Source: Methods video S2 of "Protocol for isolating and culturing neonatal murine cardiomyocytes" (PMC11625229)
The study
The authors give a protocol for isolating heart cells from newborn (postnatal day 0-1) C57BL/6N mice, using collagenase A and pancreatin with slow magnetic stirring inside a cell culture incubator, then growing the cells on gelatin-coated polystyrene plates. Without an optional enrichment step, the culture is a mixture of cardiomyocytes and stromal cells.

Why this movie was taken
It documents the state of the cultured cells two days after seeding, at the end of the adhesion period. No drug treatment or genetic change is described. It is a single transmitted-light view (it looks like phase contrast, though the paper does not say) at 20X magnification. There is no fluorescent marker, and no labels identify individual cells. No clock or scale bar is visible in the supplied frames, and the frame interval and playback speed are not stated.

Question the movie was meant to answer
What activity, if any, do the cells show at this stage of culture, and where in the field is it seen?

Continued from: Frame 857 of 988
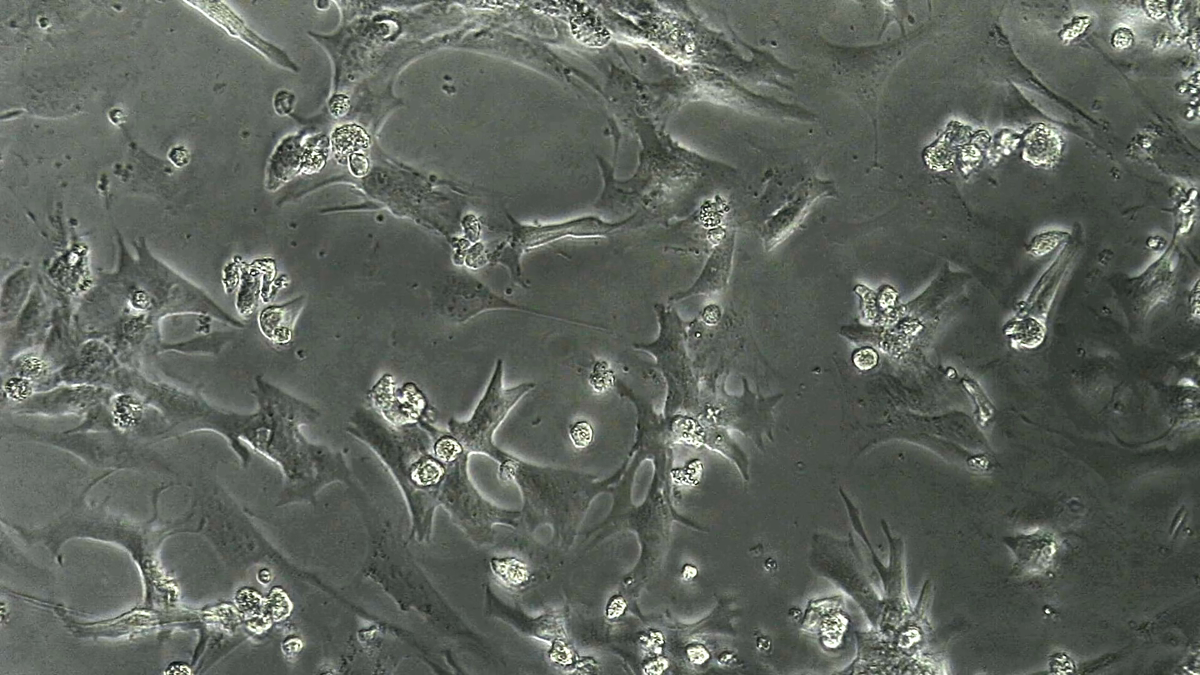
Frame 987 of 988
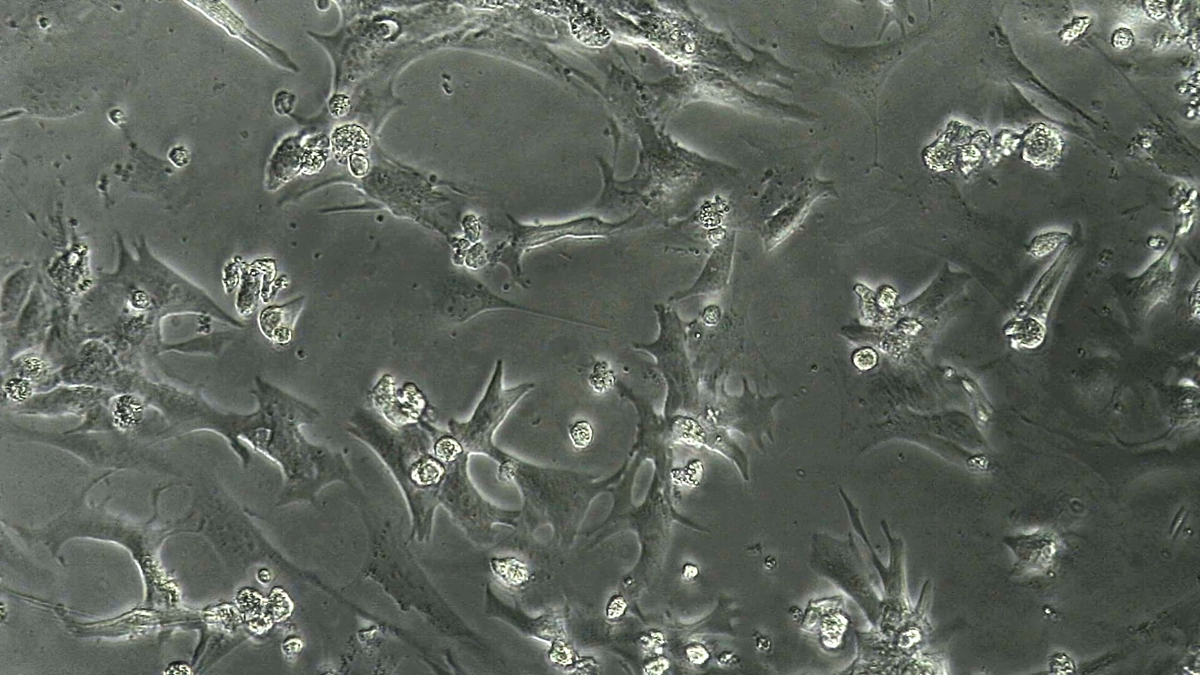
The recording ends with the beating groups still active and still caught at different phases. The central network and its lower-edge cells contracted at about frame 981 and are partly relaxed, which is why the granular bodies on the right limb sharpen and soften. The broad spread cell is just shortening: its slender refractile passenger looks smeared because it is being pulled toward the cell's middle. The ring around the oval bare space, the left-edge sheet and the right margin are in their rest phase. Since frame 857 the groups have made four to six complete beats each, the broad spread cell again the slowest.

The limb and the broad spread cell contract at different times, so these two sites are not coupled, although each is coupled to its own partners: the limb to the lower-edge cells and fan, the broad cell to the small angular cell below it. The long thin process, the lone rounded cell and most of the upper-right cluster stay still. Beating is therefore widespread in connected patches, small in amplitude and fully reversible, and it does not involve every cell.

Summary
Two days after seeding, many of the newborn heart cells have re-attached, spread into strands and resumed spontaneous beating. From frame 1 to 987 at least five groups contract rhythmically and independently: the central network with its right limb, forked cell, lower-edge cells and fan (42 beats); the ring around the large oval bare space (43); the left-edge sheet and lower-left strands (50); the broad spread cell to the right of the network (32); and the right-margin strand (43). Each contraction lasts about 5 to 7 frames at half height and moves cells by at most about a sixth of a rounded cell's width, then reverses fully. In other work, membrane excitation and calcium release drive myosin on actin, and calcium reuptake lets the cell relax. Neighbours on opposite sides of a contracting cell move toward each other, while the lone rounded cell and most of the upper-right cluster stay still, so neither stage movement nor recording blur explains it. Anchor points and the cell with the long thin process keep their positions.

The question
Answered for this field: the cells beat spontaneously, in patches across most of the field. Within a patch the cells contract together, within about two frames. Between patches the mean cycle differs (about 20 frames in the left-edge sheet, 23 in the ring and right margin, 24 in the central network, 30 in the broad spread cell) or the phase drifts, so there is no field-wide synchrony. The authors state that most cardiomyocytes beat at this stage, which fits, but the unlabelled view cannot count beating cells or separate cardiomyocytes from passengers and stromal cells pulled along. Without a frame interval no true rate follows; ordinary 25 to 30 frames per second playback at real speed would give roughly 50 to 90 beats per minute.

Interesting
First, neighbouring patches keep separate rhythms to the end. In other work, two beating rat cardiomyocytes synchronised about 90 minutes after making contact (PMC517946), so these patches probably lack working junctions, or are separated by bare substrate or poorly conducting stromal cells. Confidence is high for independence, low for the cause. Calcium imaging followed by connexin 43, troponin and vimentin staining of the same field would test it.

Second, the small angular cell below the broad spread cell matches all 32 of its beats, although no strand joining them is obvious in this contrast. A thin spread cell may link them electrically or mechanically; fibroblasts can carry synchrony between cardiomyocytes, more slowly (PMC3123623). Confidence is high for the match, moderate for coupling. Blocking gap junctions, or cutting between them, would tell.

Third, solitary rhythms are unstable. A rounded cell at the end of the upper-right cluster beats irregularly, quickens from about frame 597 to 797 and slows again; the elongated upper-left cell beats 23 times with growing gaps; an elongated cell carrying a rounded body twitches only seven times. Isolated mouse cardiomyocytes also vary widely in interval (PMC8178324). A rounded shape therefore need not mean a dead cell, though the cell beneath could be moving it. Viability and calcium dyes with later imaging would test this.

